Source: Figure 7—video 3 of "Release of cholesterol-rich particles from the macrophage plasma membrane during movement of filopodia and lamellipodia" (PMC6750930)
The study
The authors study ~30-nm particles found on the substrate around cultured mouse macrophages. They combine live-cell imaging with scanning electron microscopy (SEM) and NanoSIMS (isotope imaging) of the same cells, and use drugs to ask how the particles arise and what they contain.

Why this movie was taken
It is the live-cell part of one such experiment, with mouse peritoneal macrophages in 2 µM focal adhesion kinase (FAK) inhibitor. FAK takes part in disassembling focal adhesions, which attach cells to the substrate. Cells sit on an iridium- and poly-D-lysine-coated gridded glass-bottom dish. Single grey panel, apparently transmitted light, 20× objective, no fluorescent marker; cholesterol probes were added only after filming. Images every 5 min for 24 h; the file is said to show the final 10 h. No clock or scale bar is visible in the first and last frames. A red arrow marks an area of cell edge chosen by the authors; the white dashed box marks the area later imaged by SEM and NanoSIMS. The faint beaded line is not identified.

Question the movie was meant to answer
What do the macrophages and their edges do under FAK inhibitor, and where relative to the boxed area?

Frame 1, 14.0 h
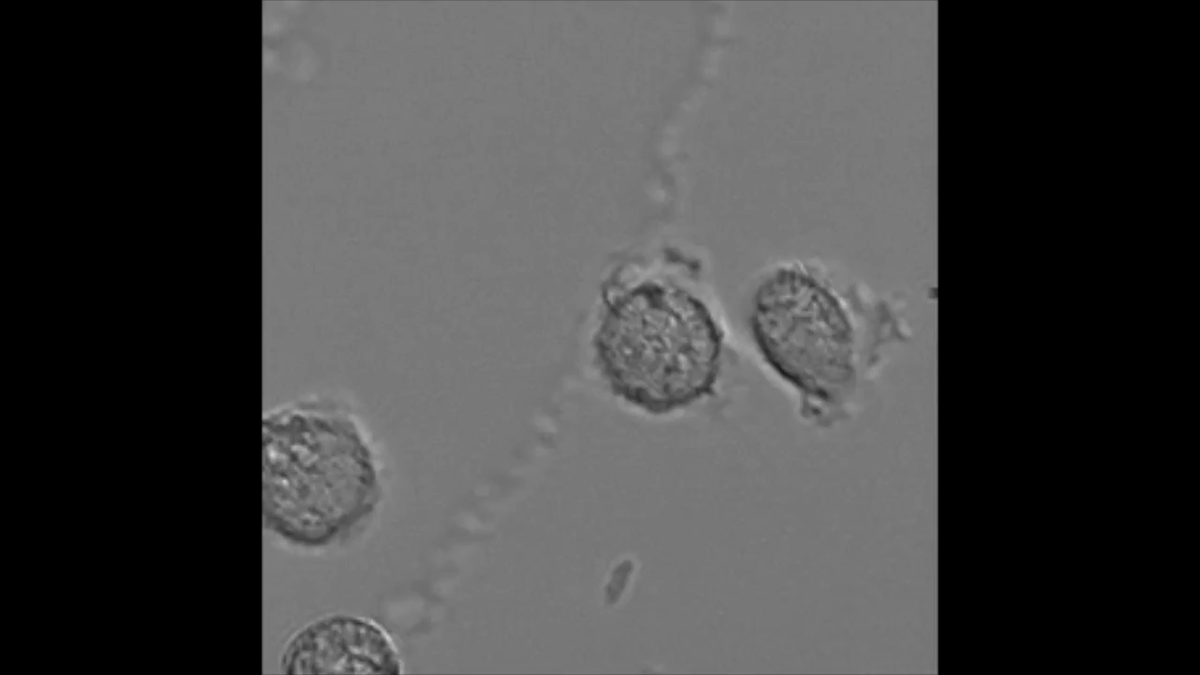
These mouse peritoneal macrophages crawl by pushing out thin, actin-driven sheets, anchoring them through integrin adhesions, then releasing older adhesions so the edge can pull back. Focal adhesion kinase (FAK) helps turn those adhesions over. Fibroblasts without FAK fail to disassemble adhesions on cue [PMC2653743], and macrophages without it are reported both to turn adhesions over poorly and to be unable to keep lamellipodia stable [PMC4886679]. Inhibited cells might therefore release poorly, or push out sheets that do not last. The experiment asks how edges behave, and whether that relates to the ~30-nm particles left on the substrate. Those particles are far too small to resolve here; this movie can supply only the history of cell movement, for comparison with later SEM and NanoSIMS.

By this point, probably many hours into FAK inhibitor, the macrophages are attached but compact. Contrast comes from refractive index, so their thick, granular, organelle-rich bodies stand out while very thin lamellae could go unseen. The two central cells lie close together without obvious overlap. The rounder one carries irregular folds along one side, probably ruffles; its oval neighbour has a small knobbed projection at one end and ragged material beside its outer flank, which could be thin lamella or retained membrane. Two more rounded cells sit near the field's margin. A single frame cannot separate advancing edges from retracting ones.

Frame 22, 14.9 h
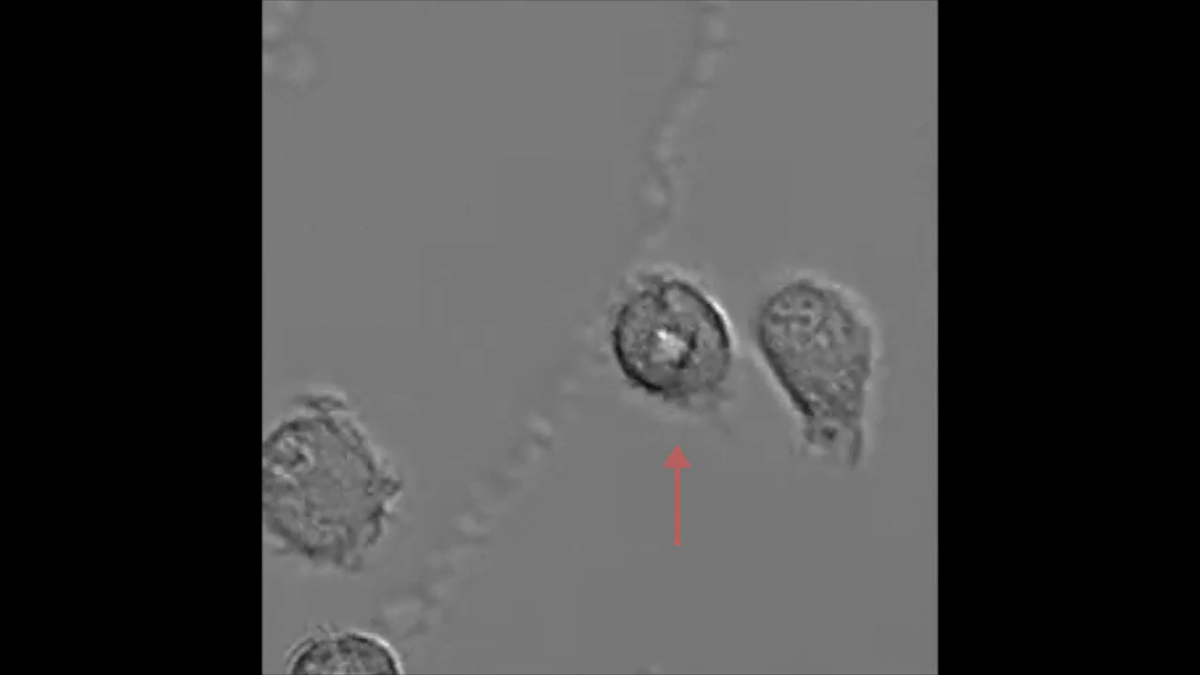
The macrophages keep building and dismantling actin-rich ruffles but barely travel, so FAK inhibitor has not stopped protrusion, and at this resolution many edges still withdraw within minutes. The rounder central cell spreads, pushes a lobe from one side, then extends a ruffled sheet from another flank, suggesting that no single front wins. Its neighbour is more polarized, lengthening into a teardrop with persistent ruffling at its narrow end. The ragged material beside that neighbour was more likely active lamella than retained membrane, because it changed quickly.

The rounder cell then contracts twice. Near 14.7 h it withdraws its ruffled sheet into a compact disc, by 14.8 h it has respread with a fresh tuft, and by 14.9 h it has pulled in again to a smaller, high-contrast body, probably by actomyosin contraction. Its bright centre could be a vacuole or simply lensing by a thicker cell. A thin strand lies outside the arrowed corner from about 14.2 h and is still there at 14.9 h, probably a retraction fibre or narrow lamella that stays anchored while the body pulls in. Recovery after the first contraction makes injury a less likely cause of the second, although detachment remains possible.

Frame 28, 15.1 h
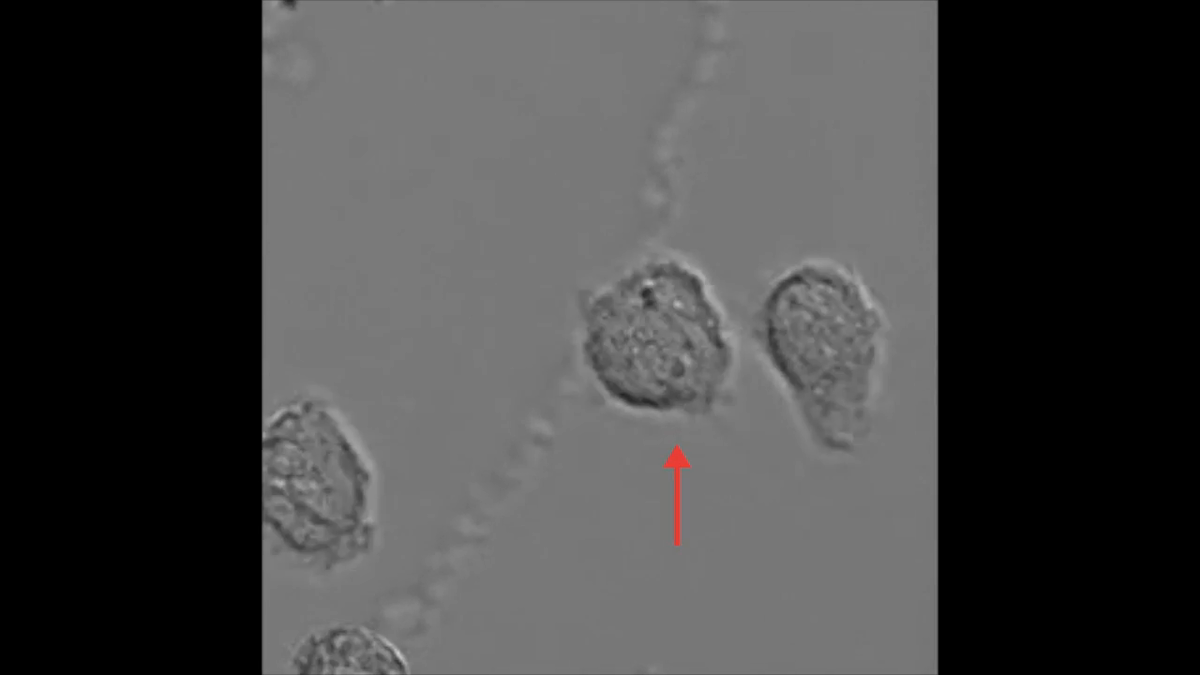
The contracted macrophage respreads within minutes, so it was not dying or detaching for good: its actin machinery and enough adhesion survived to flatten it again. Its bright centre disappears as the body broadens and granules come into view, which favours lensing by a thick, rounded cell over a stable vacuole, although a transient vacuole remains possible.

Recovery is lopsided. The cell gains most ground on the flank away from its neighbour, while the arrowed edge advances little. Partway through, that side tapers to a point near the persisting faint fringe, as if a few anchored strands still hold there. Long-lived adhesions under FAK inhibitor could explain this, but adhesions are not visible.

The neighbour gathers its narrow end into a dense fold, probably a ruffle, then smooths it out without travelling. The large cell at the margin pushes out two rounded lobes, either ruffles or blebs, and loses both by the end. Protrusion therefore remains vigorous and reversible, with little net migration.

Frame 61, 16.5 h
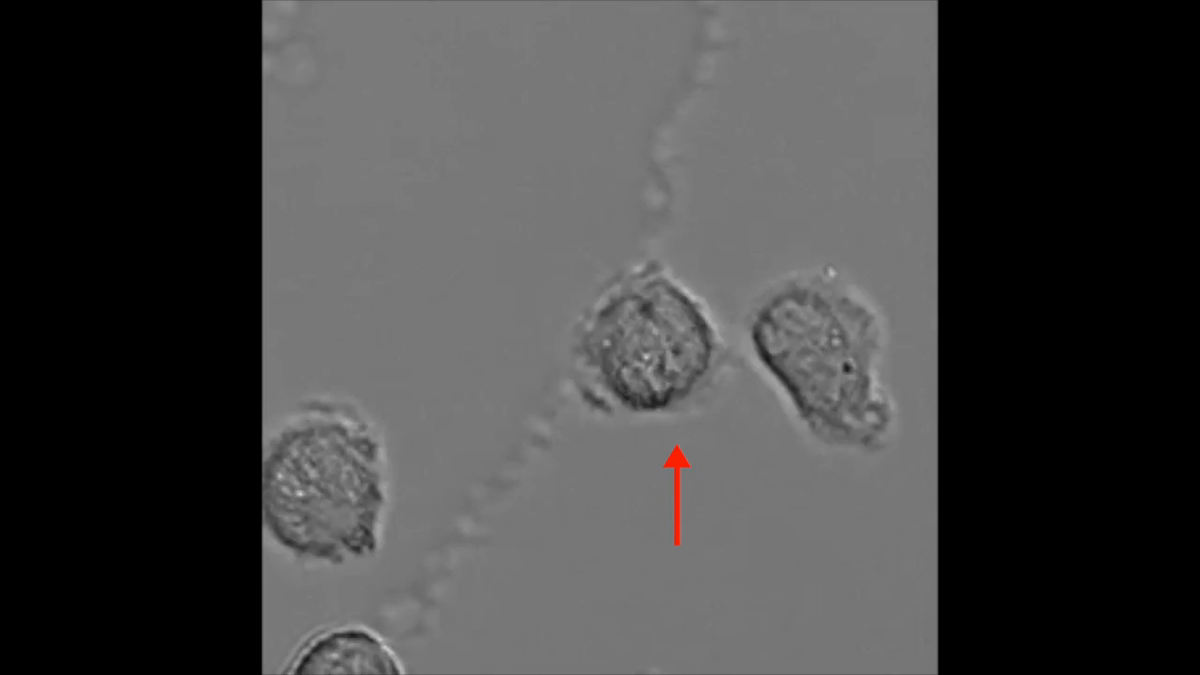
The macrophages keep cycling between spreading and contraction without leaving their places, so protrusion and contractility both continue under FAK inhibitor. The rounder cell narrows by 15.3 h, stays fairly compact until 15.5 h, has broadened again by 15.6–15.8 h, then draws its thick body in at 16.4–16.5 h. Its bright centre returns at 15.5 h and fades on respreading, further favouring lensing. The last contraction is different: thin lamella with dark ruffled folds remains around the flank away from its neighbour, so the body gathers while its periphery probably stays attached.

The thin strand at the arrowed corner, present since about 14.2 h, thickens into a tapered process at 15.6–15.8 h, is faint at 16.0 h and gone by 16.1 h. A tether that outlasts several contractions over nearly two hours fits a retraction fibre held by a long-lived adhesion, though adhesions are not visible. At 15.6 h a second fine strand crosses the gap to the neighbour's flank, so the cells probably touch briefly.

The neighbour swaps its narrow ruffling tip for a broad ruffled sheet along its outer flank. A dark particle appears at that flank by 15.5 h and stays with the cell, later overlying its body. It is probably captured debris, but engulfment and surface sticking look alike here.

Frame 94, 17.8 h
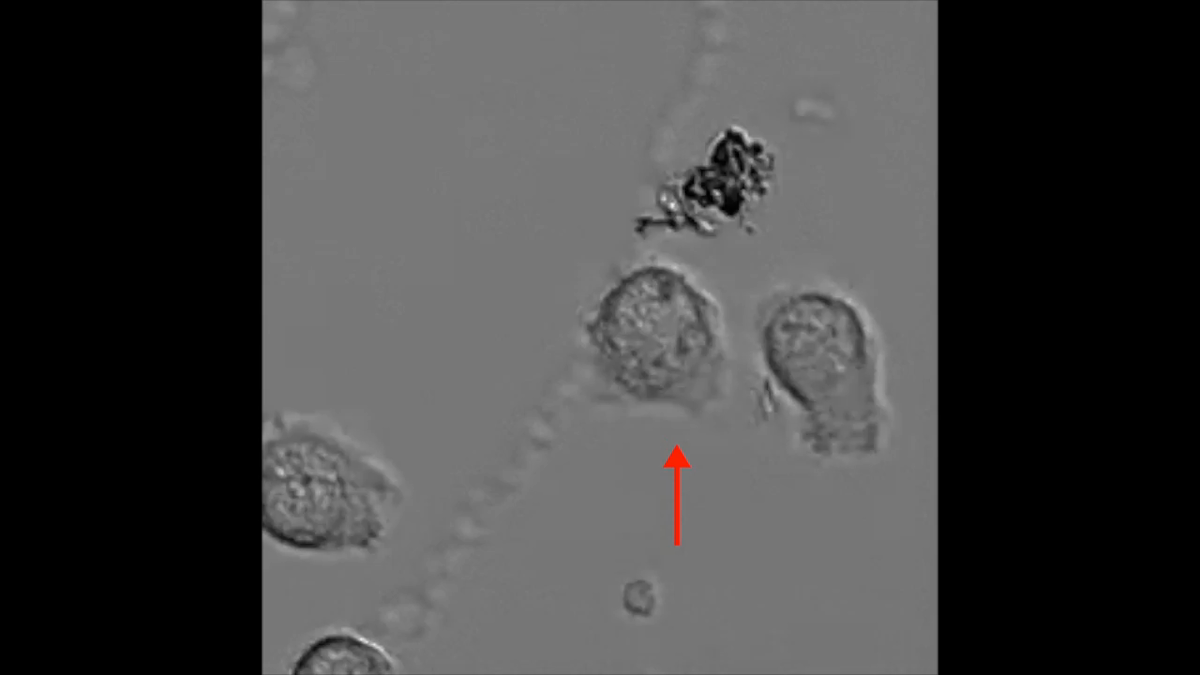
The rounder macrophage pulls in the sheet it left spread at 16.5 h, then rebuilds its edge on the arrowed side. By 16.7 h it is a compact disc, so most of that periphery was releasable despite FAK inhibitor. Ruffled sheets on its far flank at 17.0 and 17.2 h are also drawn in. At about 17.4 h fine spikes fringe its rim and faint strands reach toward the neighbour. By 17.5 h the cell has broadened and a pointed process from this corner meets the neighbour's flank; by 17.6 h the process has withdrawn, leaving a thin strand in the gap, as expected of a retraction fibre. By 17.8 h a thin lamella fills the arrowed side, its shallow edge slung between pointed corners, as when a sheet under tension is held at a few anchors. The weak advance there noted earlier was therefore temporary.

The neighbour loses its flank ruffle, tapers, then broadens its narrow end into a square, ruffled lamella. Its dark particle is still sharp at the outer rim at 17.7 h but not evident at 17.8 h; loss, defocus or breakdown could explain that. The dark clump near the cells arrives abruptly at 17.8 h, probably drifting debris, with no sign that either cell produced it.

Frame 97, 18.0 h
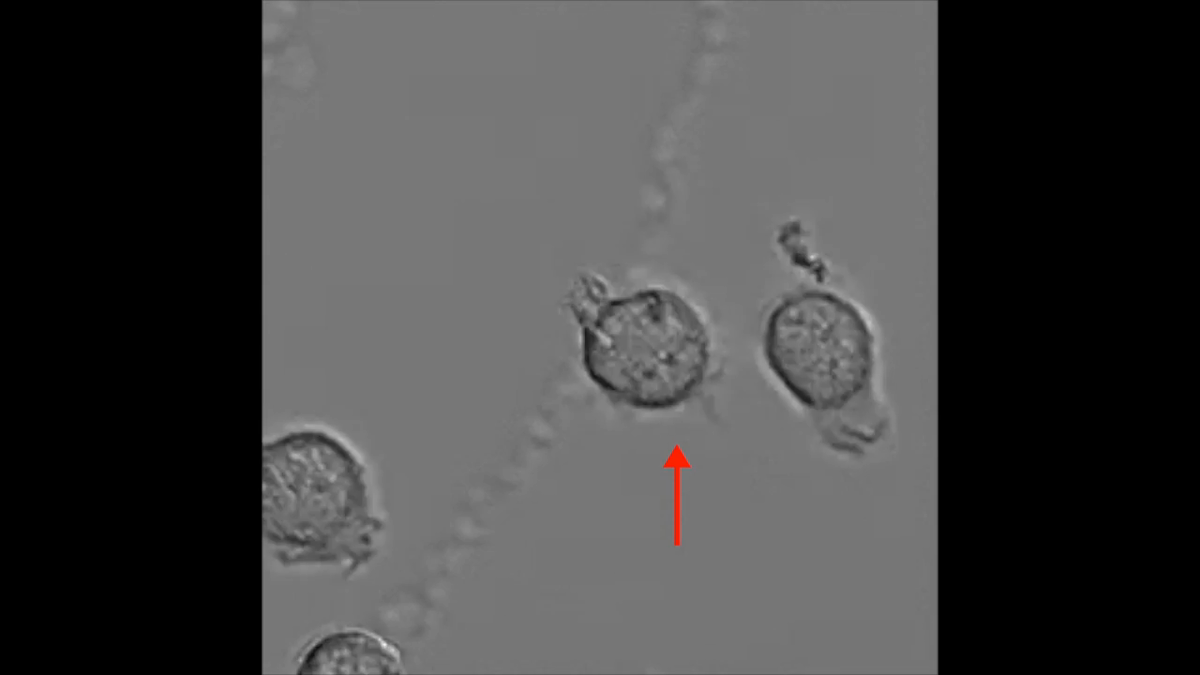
The rounder macrophage takes back the arrowed-side lamella within about ten minutes, so the sheet slung between pointed corners was only briefly held. Its body tightens into a smooth-rimmed disc, probably by actomyosin contraction, yet faint strands remain outside the rim near the corner facing its neighbour. That pattern fits retraction fibres: most of the sheet releases while a few anchored points hold. FAK inhibition may favour this, but untreated macrophages also leave such fibres.

On the opposite flank a knobbed, textured tuft now projects from a notch in the cell. It could be a folded ruffle or a captured fragment; whether it is drawn in or retracted will help decide. The large clump has gone and a smaller one lies by the neighbour, which strengthens the case for drifting debris.

The neighbour's body rounds up as its square lamella becomes a thinner sheet with dark folds at the tip, probably ruffles. The large marginal cell also shifts its ruffling to its lower flank.

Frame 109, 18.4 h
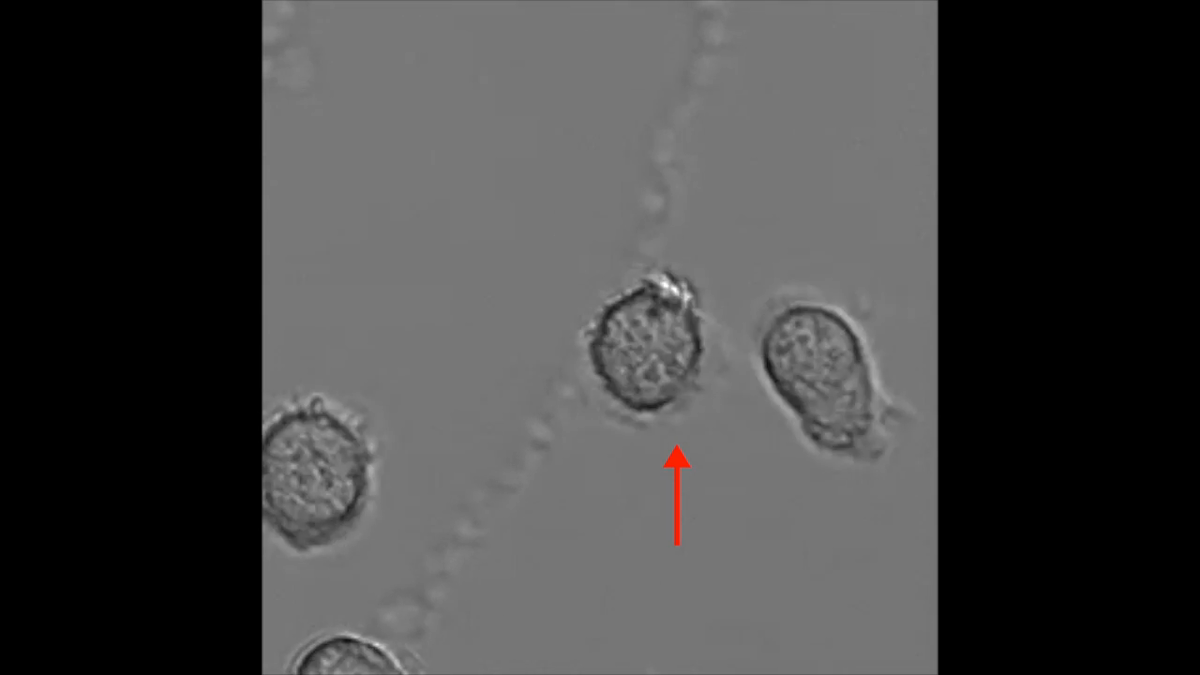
The rounder macrophage loses its knobbed tuft by 18.1 h, with no matching inclusion seen in the body. This favours a folded ruffle that collapsed, although a loosely stuck fragment could have detached. It then raises a crooked fold on the flank away from the arrow and by 18.4 h contracts beneath a bright, dense tuft there, probably membrane gathered upward out of the focal plane. Short strands outside the rim at 18.1–18.2 h and a faint fringe on the arrowed side at 18.4 h suggest that some thin periphery stays anchored as the body shrinks.

The neighbour rebuilds a broad, thin lamella at its narrow end, then gathers much of it into dense folds, leaving a fine strand at its outer side. The drifting clump passes this cell by 18.1 h and is gone by 18.2 h, so it was not captured. The large marginal cell spreads a ruffled flank, then contracts with spikes around its rim. FAK inhibitor still permits rapid edge turnover without much travel.

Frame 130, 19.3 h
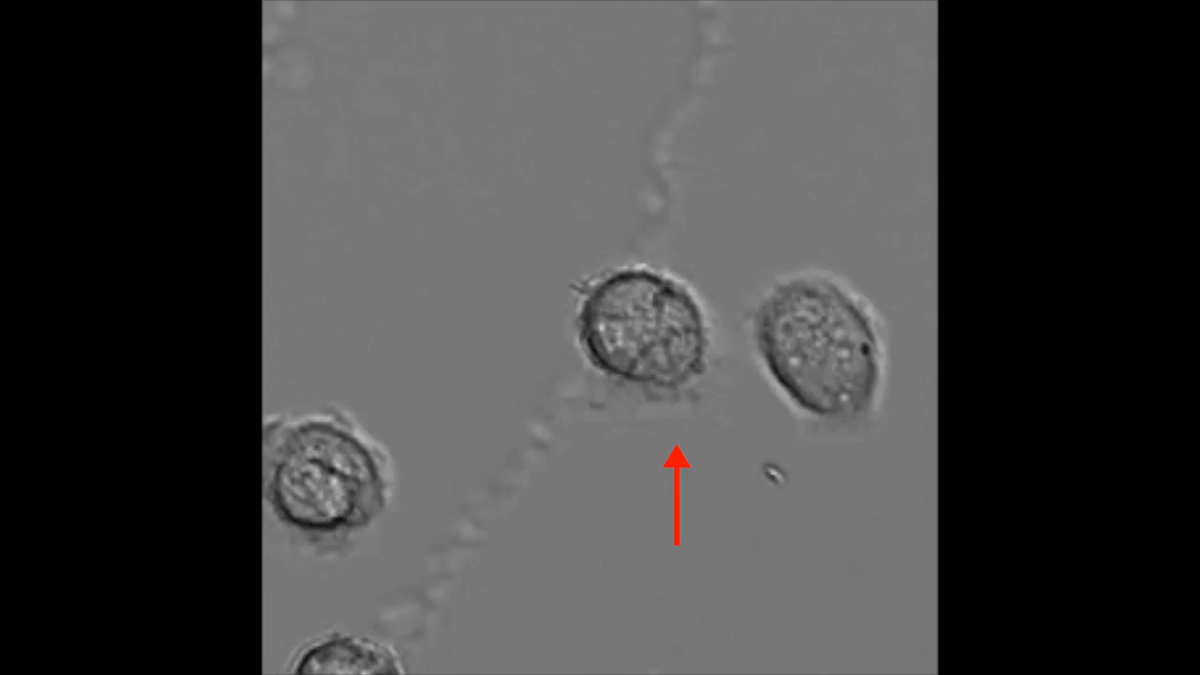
The rounder macrophage contracts and respreads once more, then ends with body and periphery separated: its thick body pulls away from the arrowed side while a thin sheet stays behind. The bright tuft is gone by 18.6 h, as expected of a transient upward fold, and after contracting at 18.7 h the cell holds a broad, flattened edge toward the arrow at 19.0–19.2 h. By 19.3 h the body has withdrawn, but a faint, straight-edged film remains close to that former boundary. Lasting adhesions could hold such a film against actomyosin tension, although a freshly extended lamella would look similar.

The neighbour ruffles at its narrow end until 19.2 h, then draws it into an oval body, leaving a faint fringe. A dark spot at its outer flank from 18.7 h may be the earlier particle back in focus, or a new one. The marginal cell throws out an extensive ruffled skirt at 19.2 h and gathers most of it in by 19.3 h, so rapid release still occurs under FAK inhibitor.

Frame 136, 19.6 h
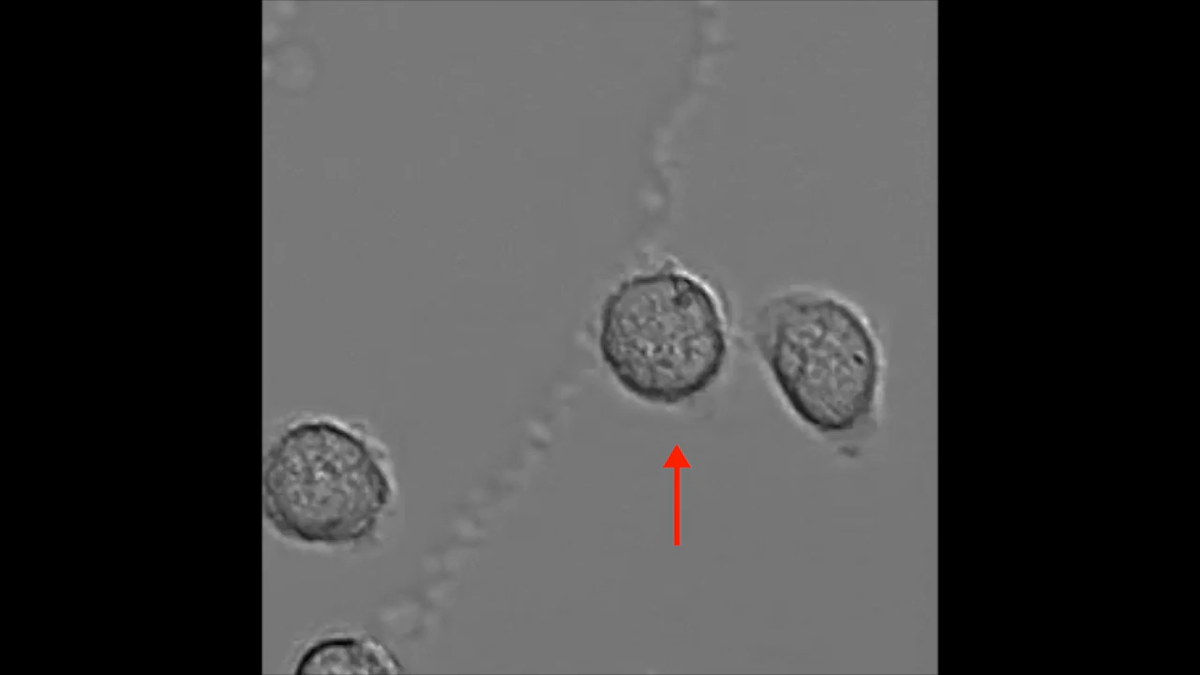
The rounder macrophage clears most of the thin film seen at 19.3 h within about ten minutes, so that sheet was not held by durable adhesions along its whole edge. At 19.4 h the body is folded and bright toward the arrowed side, probably thickened by contraction, while a pointed flap of lamella remains at one corner. By 19.6 h the cell is a broad, even disc shifted slightly toward its neighbour, with only a trace of material on the arrowed side. A faint bridge-like strand lies between the two cells, but contact is uncertain.

The neighbour pushes out a tapered lamella by 19.4 h, then pulls it back and spreads a thin sheet toward the rounder cell. A small dark fragment sits just beyond the retracted tip; it could be a still-attached ruffle, membrane left behind, or debris. Its persistence would help decide. The dark flank spot stays with this cell, consistent with a captured particle. The marginal cell also loses its ruffled skirt.

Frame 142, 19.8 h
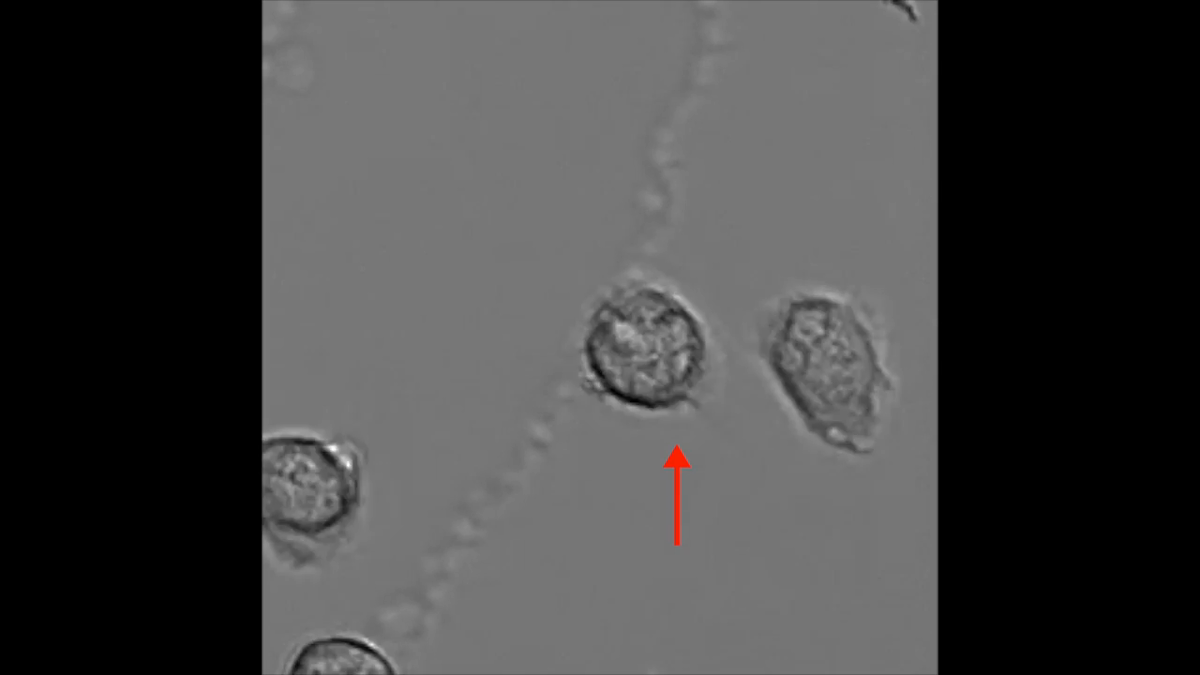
The rounder macrophage takes a short step away from its neighbour, roughly a sixth of its width, showing that protrusion can still be coupled to body movement under FAK inhibitor. At 19.7 h it extends a thin sheet with dark ruffles on the far flank. By 19.8 h that sheet has shrunk to a small tuft and the body has shifted toward it, as if contraction pulled against a front that briefly held. A spike remains at the trailing, arrowed corner, consistent with a retraction fibre. The folds and bright patch over the body fit contraction, though a vacuole is possible.

The neighbour withdraws its facing sheet and the bridge-like strand vanishes, so any contact was brief. Its narrow end then refills the area of the dark fragment with lamella, which favours a still-attached ruffle over shed membrane, although recapture would look alike. The rounded bright spot near that tip may be a fold or a macropinosome.

The marginal cell throws out a pointed ruffle, then contracts away from it, leaving a thin sheet beneath its body.

